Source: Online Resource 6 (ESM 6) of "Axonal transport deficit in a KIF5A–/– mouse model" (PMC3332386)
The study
KIF5A is a neuronal kinesin heavy chain, a microtubule motor protein; mutations in it cause a hereditary spastic paraplegia (SPG10). The authors culture primary motor and sensory neurons from the lumbar spinal cord and adjacent ganglia of E12.5 mouse embryos (KIF5A+/+, KIF5A+/– and KIF5A–/–) and compare survival, process outgrowth and mitochondria.

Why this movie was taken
It is one of three movies (Online Resources 4, 5 and 6) of mitochondrial movements in living motor neurons, stained after 4 days in culture. The file caption does not give the genotype; if the three follow the paper's usual order, this one is KIF5A–/–, but that is unsure. Single greyscale panel, fluorescence microscopy at 37°C and 5% CO2. The bright signal is mitochondria labelled with MitoTracker (Red and Green FM were both used; which is shown is not stated). The methods give one image per 15 s, with tracking over 30 min; the file may repeat or interpolate frames, so time per movie frame is unsure. No clock or scale bar.

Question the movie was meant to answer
How do mitochondria move along the axon, in which directions and how fast, and does this depend on KIF5A genotype?

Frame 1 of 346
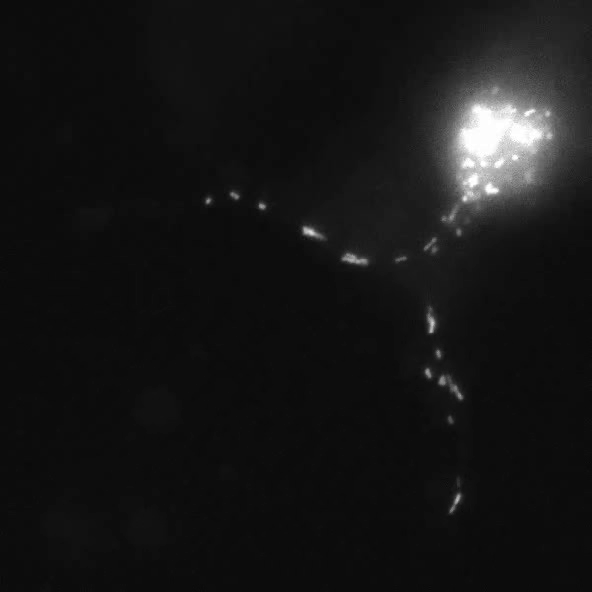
A cultured embryonic motor neuron keeps most of its mitochondria in the cell body, where MitoTracker signal is so dense that it saturates, and sends a sparse supply into its processes. Strung-out mitochondria trace a process that leaves the soma and apparently forks, one branch running away to the side and the other at a steep angle to it. Only mitochondria are labelled, so the membrane between them, the exact branch point and which branch is the axon remain unseen.

In axons generally, microtubules point their plus ends outward: kinesins, chiefly KIF5 working through Miro and TRAK/Milton adaptors, carry mitochondria toward the tip, and dynein returns them. Many mitochondria are anchored at any one time, supplying ATP and buffering calcium locally. KIF5A shares this work with KIF5B and KIF5C, so its loss could reduce transport without abolishing it; the movie asks how much movement remains and in which direction.

For now, the neurites hold separate short rods and dots, with a few longer or clustered ones, divided by long empty stretches. Mitochondria have therefore reached both branches, but a still frame cannot tell moving from docked ones, and such spacing also occurs in healthy axons, so it does not reveal the genotype.

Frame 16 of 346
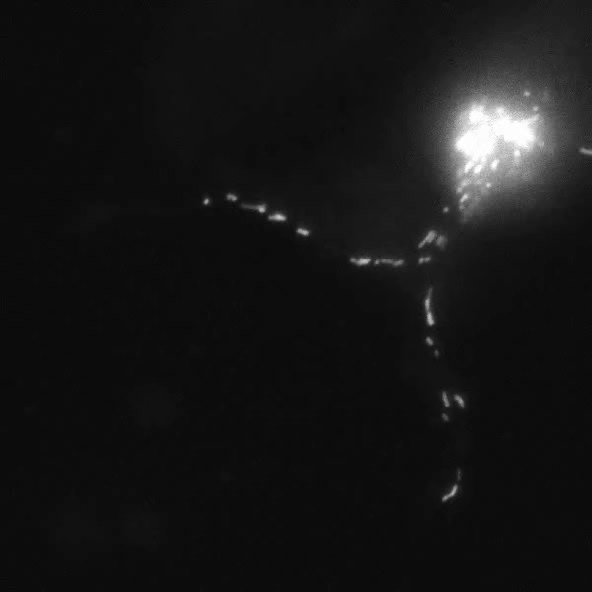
The neuron is transporting some mitochondria while others stay put. The three outermost dots of the side branch hold nearly the same places, so they are probably docked. Closer to the soma, a bright cluster loosens into two: one piece stays near the original site and the other ends up farther out, while a thin rod now lies beside the third dot. This fits outward, kinesin-driven movement, though the parts could have been separate organelles lying together or products of fission.

Mitochondria also shift around the fork, where a small one appears in the gap and later lies toward the side branch. In the steep branch, the long cluster breaks up and its members regroup. The outermost rod bends but barely travels.

Traffic is therefore not abolished, but identities are uncertain across the jumps. The stillness through the middle of the interval looks like repeated images, so it is not evidence of pausing. A rod that appears beyond the soma may belong to another process or to a neighbour.

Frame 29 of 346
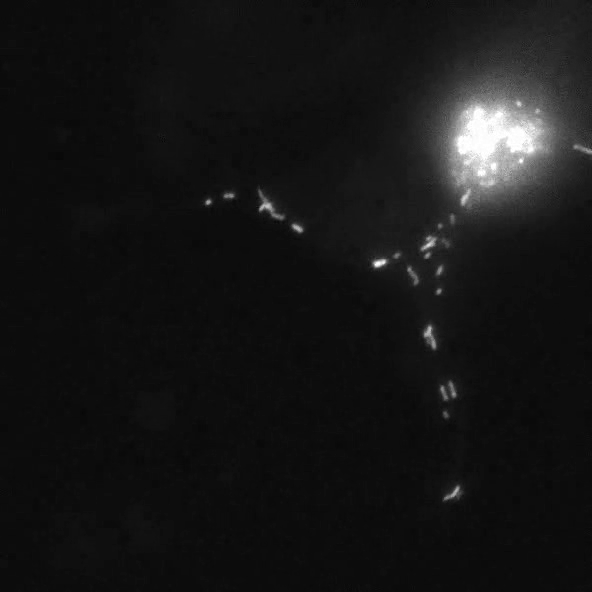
The neuron reshuffles its mitochondria most actively at the fork, while the far ends of both branches stay nearly still. About twice as many separate rods and dots now lie between soma and fork and just beyond it, including two small ones at the start of the steep branch and a rod between the branches. Some probably came out of the soma by kinesin, but a focus shift at the soma base or return from the side branch could contribute.

In the side branch, two rods near the fork first join into one row, then leave a compact bright mitochondrion closer to the fork and a dot beside it, suggesting a dynein-driven return. Farther out, neighbours gather into a branched cluster; overlap or fusion would look alike. In the steep branch, the long rod shifts outward in two steps and ends in a compact pair.

Movement thus runs both ways, though the changes fall in two jumps between otherwise repeated images, so identities and speeds remain uncertain.

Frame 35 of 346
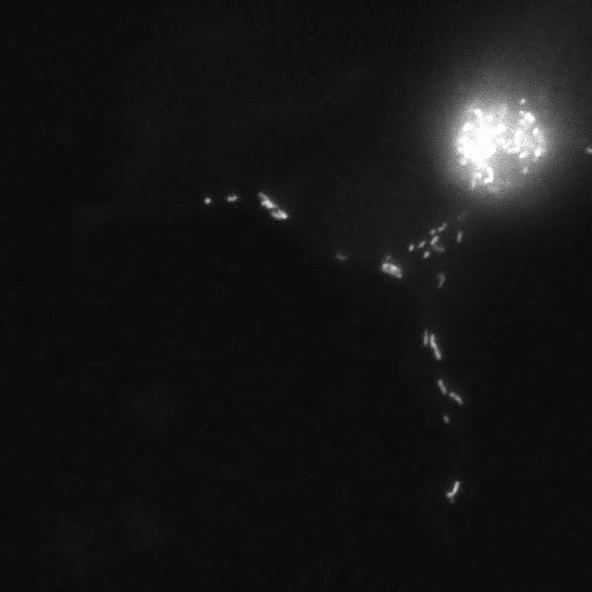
The neuron keeps exchanging mitochondria around the fork and now carries at least one outward along the side branch, while the two outermost dots there stay put, supporting docking. The rod nearest the soma in that branch's distal group holds its place at first, then disappears as the adjoining cluster gains a brighter inner end. It was probably carried outward by a kinesin to join its neighbours, by contact or fusion.

Near the fork, the bright mitochondrion gives way to a row, with a faint one farther out. The faint one then lies farther still, and the row becomes a compact cluster. The rod between the branches is lost from its place as a dimmer rod appears at the start of the steep branch, so it may have switched tracks at the fork, although joining the compact cluster would also explain its loss.

In the steep branch, one of two parallel rods slides outward past its partner; the outermost rod pivots without travelling, as if tethered. Fewer rods show at the soma exit, but individual soma mitochondria are now resolved, so focus may have shifted. Changes again fall in two jumps, so speeds remain unknown.

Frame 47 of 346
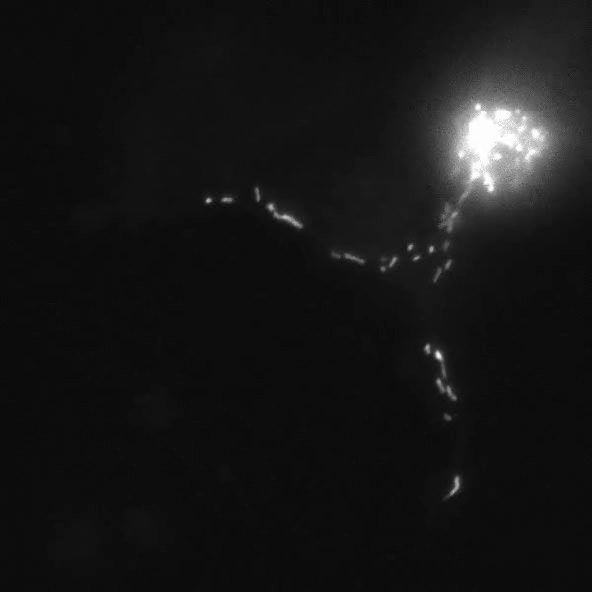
The soma now appears to be feeding mitochondria into the neurite: a thin, continuous strand spans the formerly almost empty gap at its base and meets a new group of mitochondria. This is probably a long mitochondrion drawn outward by kinesin, or several end to end, although a focus change could also have revealed it.

In the side branch, the compact cluster near the fork loosens, then leaves smaller pieces behind as a thin rod appears farther out beside the faint mitochondrion, consistent with outward transport. The distal cluster does the opposite: its inner end stretches toward the soma, probably pulled by dynein, while a short rod separates at its outer end. Its earlier gathering was therefore more likely reversible contact than lasting fusion, unless fission followed.

In the steep branch, the rod at the branch's start first dips into the entrance, and in the next image a similar thin rod lies back at the fork. It probably entered under kinesin and was pulled back, so reaching a branch does not commit a mitochondrion to it. The paired rods advance toward their neighbours. The outermost mitochondria of both branches only bend or lengthen in place, still consistent with docking.

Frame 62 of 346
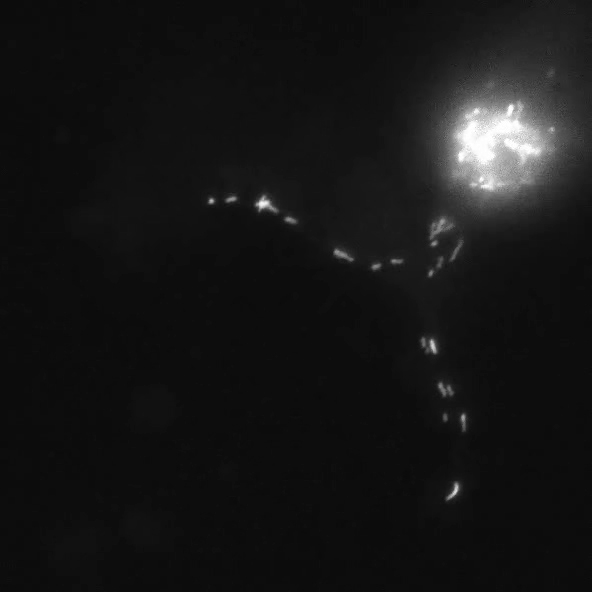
The neuron empties the stretch next to its soma while mitochondria collect just before the fork. The strand there is lost in the first jump, and beyond it a blurred group sharpens into a curled, then branched cluster with a rod beside it. The strand may have been drawn outward into this group, but the soma's own mitochondria also come into view differently, so a focus change is equally possible and the earlier suggestion of feeding from the soma is weakened.

The steep branch gives clearer evidence of outward, probably kinesin-driven transport: one of the paired rods advances in two steps, pausing between them, and ends beside the once-solitary dot. Its innermost bright mitochondrion loses its thin extension and lies slightly closer to the soma, suggesting separation or fission.

In the side branch, the long inner rod divides; its outer part gathers with the curling neighbour into a star-shaped cluster, leaving a short piece behind. The outermost mitochondria remain essentially docked.

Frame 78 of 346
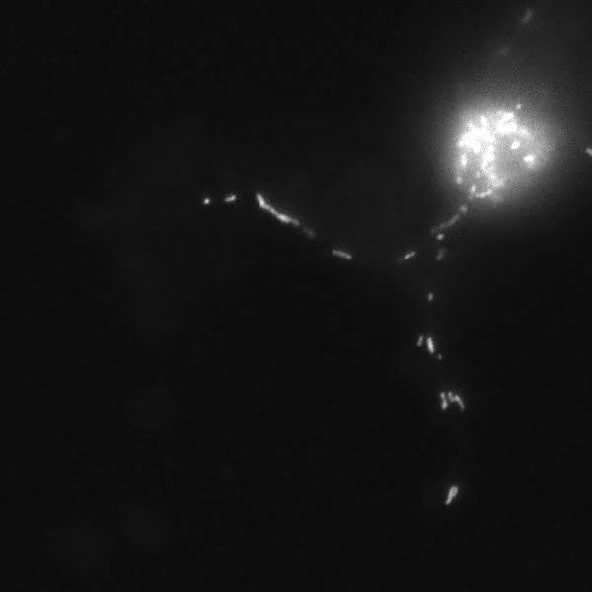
The neuron moves mitochondria in both directions, and the clearest sustained run leaves the far flank of the soma, along a route separate from the two branches. A long rod appears at the soma's edge, lies farther out in the next image, and by the end has almost left the field. This is probably kinesin-driven if the process belongs to this neuron; in a neighbour's axon passing by, its polarity would be unknown.

In the side branch, the star-shaped cluster unfolds toward the soma into a continuous filament, by end-to-end contact or fusion. Halfway along, mitochondria change places: the rod there seems to dim and move outward to the filament's inner end, while another rod from nearer the fork advances into the vacated site. Kinesin probably drives both, and the site apparently holds successive mitochondria.

In the steep branch, a small mitochondrion enters the empty stretch beyond the fork. The rod that had reached the solitary dot now shuttles and ends among its inner neighbours, so its earlier outward advance was not sustained; opposing kinesin and dynein pulls could explain this.

The cluster before the fork gives way to a strand reaching the soma again, though focus may contribute. The outermost mitochondria remain nearly fixed.

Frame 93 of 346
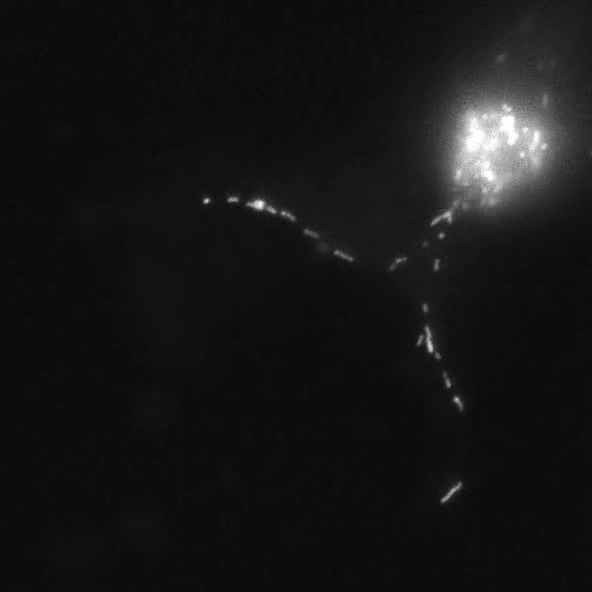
The neuron now shows that the side branch's "filament" was a chain of separate mitochondria: it splits into an outer cluster and an inner rod, re-forms, then ends as a row of spaced pieces. End-to-end contact explains this better than lasting fusion, though repeated fission and fusion would look similar.

The clearest outward run is a faint mitochondrion that emerges just beyond the fork and next lies past the rod halfway along the branch, which barely moves. A kinesin probably carried it around this docked neighbour, so anchoring there does not block the track.

In the steep branch, a rod seems to leave the outer trio, next lies between it and the inner pair, then touches the pair's inner end, consistent with a dynein-driven run home. Rods later occupy the cleared stretch, so traffic probably reverses again. The outermost rod swivels and straightens in place, as if tethered.

At the soma exit, the strand is replaced by a compact piece that then extends outward and forks, though focus may contribute.

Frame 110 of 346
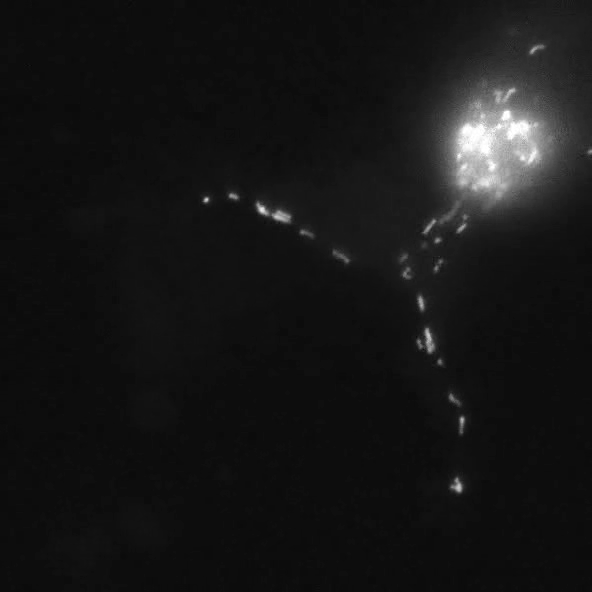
The neuron sends mitochondria into the steep branch while the mitochondria at the side branch's root fall back. Just beyond the fork in the steep branch, a mitochondrion disappears, a small dot then takes its place, and finally a longer rod. Just before that last change, two rods lay side by side at the branch entrance and only a fragmented one remains, so a kinesin probably carried the other outward. Farther along, the outer pair steps outward and then holds. The outermost rod collapses to its inner end as a compact piece, perhaps folding around a tether.

In the side branch, the chain regathers into a cluster with parallel rods, supporting reversible contact, while the halfway rod stays put. The mitochondria at the branch root shift toward the fork, and one curls, perhaps under dynein.

Two loose rows now connect the soma to the two branches, suggesting that their tracks separate before the visible fork. The soma exit piece gives way to separate rods. On the soma's side opposite the fork, away from the earlier run at its flank, a curved rod appears and lies farther out in the next image while others gather at the soma's edge. This suggests export by a further route, although focus may contribute.

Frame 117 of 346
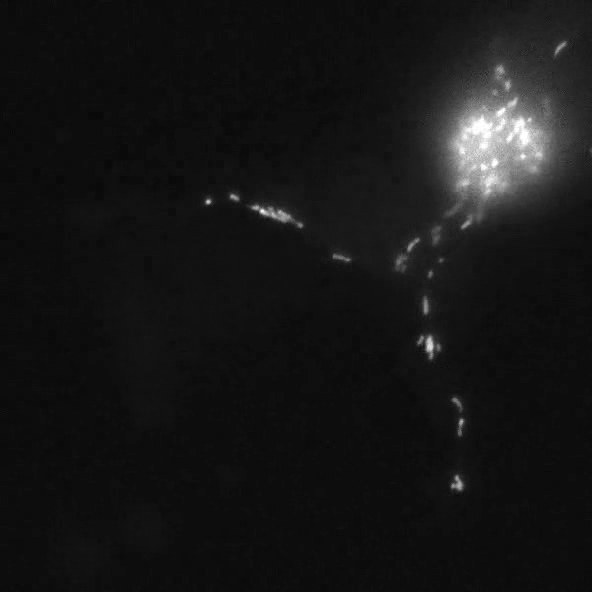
The neuron moves a mitochondrion outward between soma and fork, while traffic in the steep branch reverses over short distances. A rod and its neighbour first gather into a cluster partway to the fork. In the second jump a rod lies farther out, almost touching the mitochondria at the side branch's root, probably carried there by a kinesin. Those at the root stay where they had fallen back to, so the newcomer is arriving behind them rather than pushing them outward.

In the steep branch, the innermost rod disappears as the next cluster becomes brighter and more compact, then a rod lies near the old site again. It may have shuttled out and back, or a newcomer may have replaced it. The small dot beyond this cluster advances, then is lost, either joining the outer pair or returning to the cluster's flank.

The side branch's cluster stretches into a tight chain, again reversible contact, while its halfway rod bends and straightens in place, as a tethered one would. Opposite the fork, a rod moves away from the soma, then slips back slightly.

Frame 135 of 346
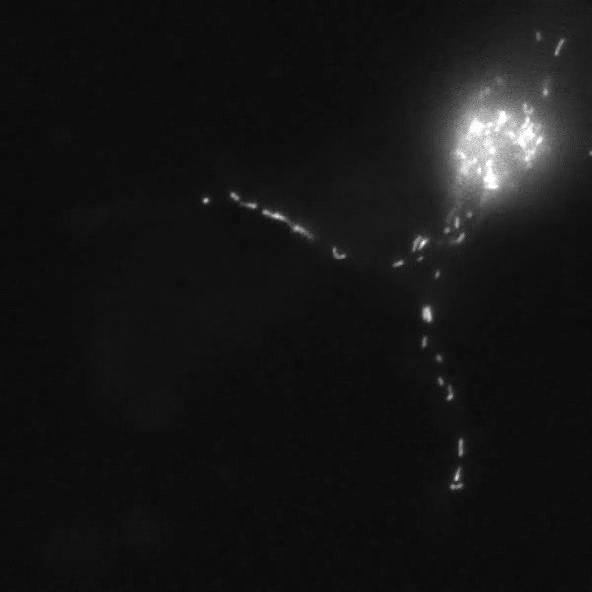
The neuron disperses the clustered mitochondria of its steep branch in both directions. The innermost rod first vanishes, probably into the cluster, which then breaks up: a bright mitochondrion lies closer to the fork and small pieces lie where the cluster was. That fits a dynein-driven return of one member, with fission or simple separation leaving the rest. Meanwhile the outer pair splits, its outer member advancing in steps toward the branch's outermost mitochondrion, as kinesin would drive it, while its partner stays roughly in place and gains a dot beside it. The outermost mitochondrion unfolds into two pieces without leaving its site, so it remains tethered or has divided there.

The side branch's chain again loosens into a row, its inner end creeping toward the soma, while the halfway rod only bends into a hook. At the fork, mitochondria regroup as two parallel rods, with little net travel.

Opposite the fork, a small mitochondrion appears progressively farther from the soma, strengthening the case for export there, though focus changes at the soma still limit tracking.

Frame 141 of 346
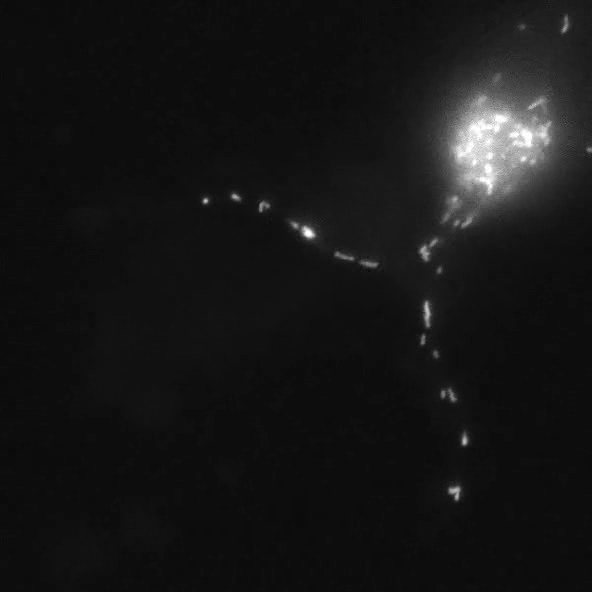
The neuron moves a mitochondrion outward from the root of its side branch, probably by kinesin. In two steps, a rod that had rested just past the fork comes almost to touch the halfway rod. That rod straightens from its hook but keeps its place, again behaving as if tethered. Farther out, the chain draws apart: its inner members gather into a compact bright mitochondrion that edges toward the soma, while an outer rod separates and curls. Overlap or fusion could explain the extra brightness.

At the fork, the two parallel rods are lost, and a branched cluster later forms from pieces whose origins are uncertain.

In the steep branch, the innermost compact mitochondrion extends into a rod without leaving its site, so this is reshaping rather than transport. A small dot moves outward to lie beside its neighbour, whereas the advancing outer rod shortens and slips back slightly, so its run was not sustained. The outermost mitochondria refold in place.

Opposite the fork, a rod continues away from the soma as another appears at the soma's edge, which supports export.

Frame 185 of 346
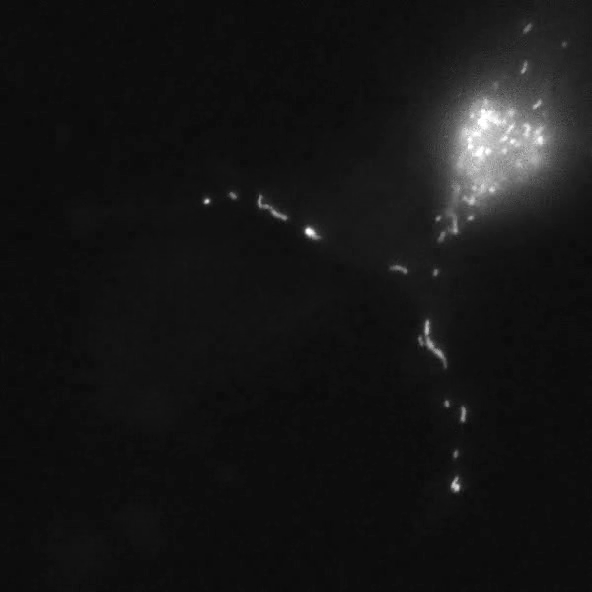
The neuron clears the halfway site of its side branch in two steps, so docking there was reversible. The newly arrived inner rod leaves first, as a curved mitochondrion appears just past the fork, fitting a dynein-driven return. The long-resident rod goes next, as the distal chain gains a faint tail toward the soma, so it may have been carried outward to join it. That tail later disappears as a faint rod lies midway. The faint rod then reaches the mitochondrion near the fork, so one mitochondrion may have gone out and come back. The chain stretches again and breaks from its bright inner mitochondrion, while the two outermost dots stay docked.

The steep branch receives mitochondria from the fork. A rod lying before the fork steps to it, then lies inside the branch beside a resident one, and later one of the parallel rods slides outward past the other. Kinesin probably drives both moves as the stretch before the fork empties. Farther out, a rod slips back toward the soma and then returns. A dot leaves its group and advances in two steps toward the outermost mitochondrion, which itself divides and rejoins near its site. Opposite the fork, an exported rod falls back toward the soma and is lost before others appear.

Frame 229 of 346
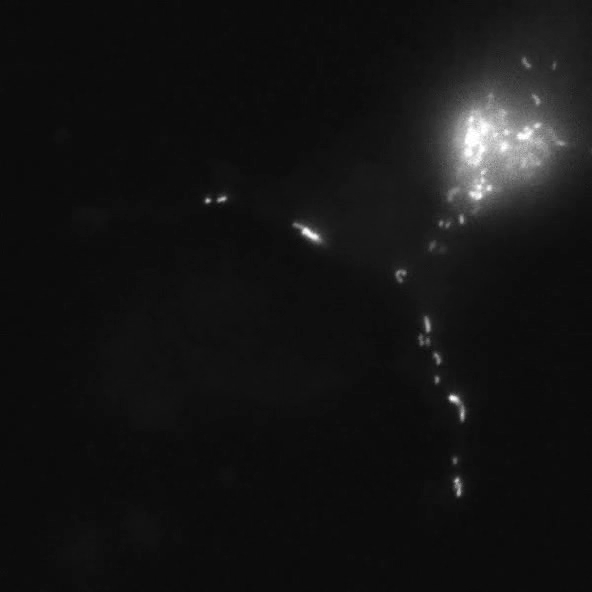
The neuron sends mitochondria outward along the steep branch, where this interval gives stepwise evidence. The outer half of the long rod there separates and advances until it meets the rod farther out, and they gather into a bright hook. A small mitochondrion then leaves the fork, enters the branch and stops beside those already there, while small pieces trail behind the hook. Kinesin is probably driving both runs. The outermost mitochondrion briefly unfolds toward the soma, then regathers at its site.

The side branch mostly returns its mitochondria. Its chain shortens to one rod as the bright inner mitochondrion gains signal. That rod first slides outward beside the outer dots, pauses, then is lost in one jump. The signal lost from the outer stretch, about a sixth of the branch's outer total, reappears at the bright mitochondrion while the total stays level, which supports a dynein-driven return. The inner of the two outermost dots shifts outward to near its partner, so it was not permanently docked as earlier notes held, but it does not brighten and so did not take up the rod.

Between soma and fork, a row extends toward the side branch, then is lost, perhaps retreating. The rod near the fork merely curls. Both directions of transport persist.

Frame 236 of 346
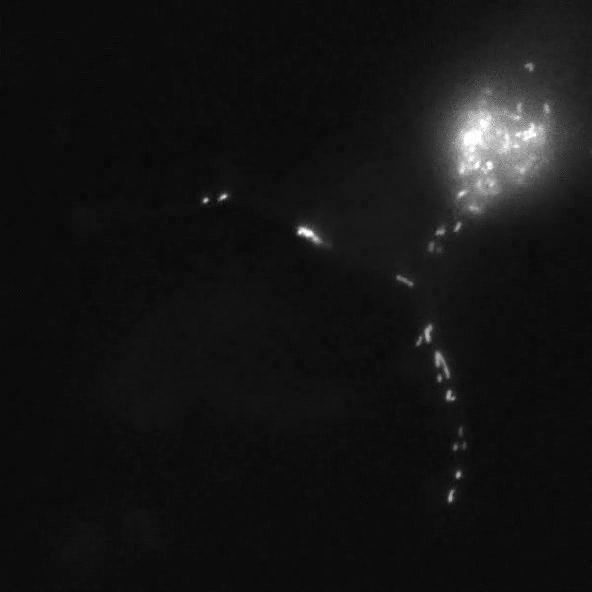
The neuron breaks up the bright hook in its steep branch and sends the parts both ways. First the hook tightens into a ring-like body with a rod pointing toward the soma, while faint dots appear in the formerly empty stretch beyond. In the second jump that rod seems to detach and lie farther inward, alongside its neighbour, leaving a small compact piece as three dots occupy the outer stretch. Dynein probably drew the rod back while kinesin carried fragments outward. The hook was thus a temporary gathering, through contact or short-lived fusion followed by fission. The branch's outermost mitochondrion separates into a dot and a short rod near the old site, so its anchoring survives reshaping.

In the side branch, the curled mitochondrion near the fork straightens with little travel, and the bright inner one draws in its outer tip. The two outermost dots barely move. Between soma and fork, small mitochondria regroup without clear net transport.

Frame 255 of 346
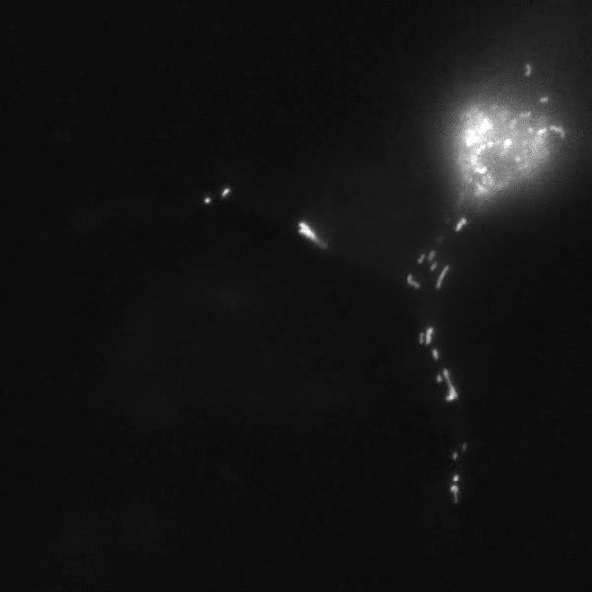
The neuron sends mitochondria outward from its soma toward the fork along two routes. A short rod near the soma exit gives way to a longer one, which next lies well down toward the steep branch, a stepwise advance consistent with kinesin. On the side-branch route, a blurred group disperses into three small pieces nearer the fork. This supports the earlier idea that the tracks separate before the visible fork, though the blurring leaves their identities uncertain. The rod at the side branch's root instead hooks and slips slightly back toward the fork.

In the steep branch, the long inner rod appears to divide or separate: a short piece stays inward while the outer part reaches the compact mitochondrion, probably by contact. The outer dots draw closer to the tip, and the outermost pair touches, then separates, near its old site.

The side branch's bright mitochondrion contracts, then re-extends toward the soma without leaving. Opposite the fork, a curved rod appears at the soma's edge, possibly another export.

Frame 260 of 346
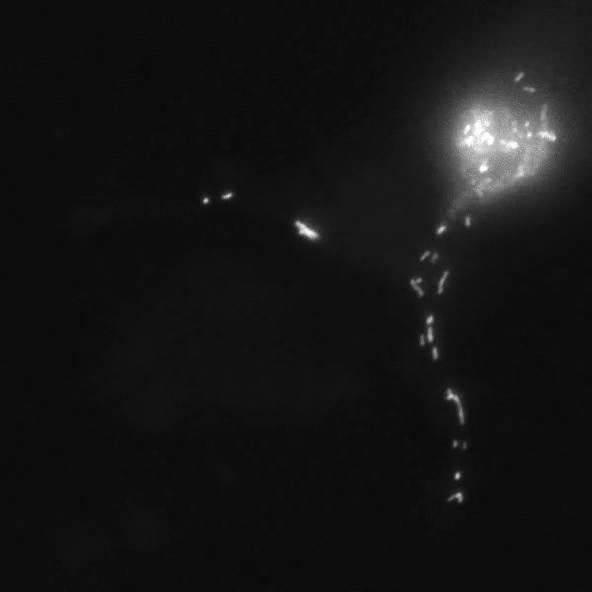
The neuron carries a mitochondrion outward in its steep branch. In the second jump, the long rod that trailed toward the soma from the compact mitochondrion disappears, and a rod of similar length now reaches beyond it toward the paired dots. A kinesin probably pulled it past, although pivoting about a fixed end could look alike. The small piece beside it vanishes as a compact mitochondrion appears at the inner end of the rods nearer the fork. That may be a dynein-driven return, but fission of an inner rod or arrival from the fork would also fit.

At the soma exit, one rod is replaced by two side by side. They then separate, the leading one edging outward, which suggests fission or a newcomer from the soma. At the side branch's root, the hook gains an arm, perhaps by contact with a nearby piece.

The side branch's bright mitochondrion retracts its inner tail in place, and the steep branch's outermost rod folds without leaving its site. Opposite the fork, the two small mitochondria draw closer together without clear export.

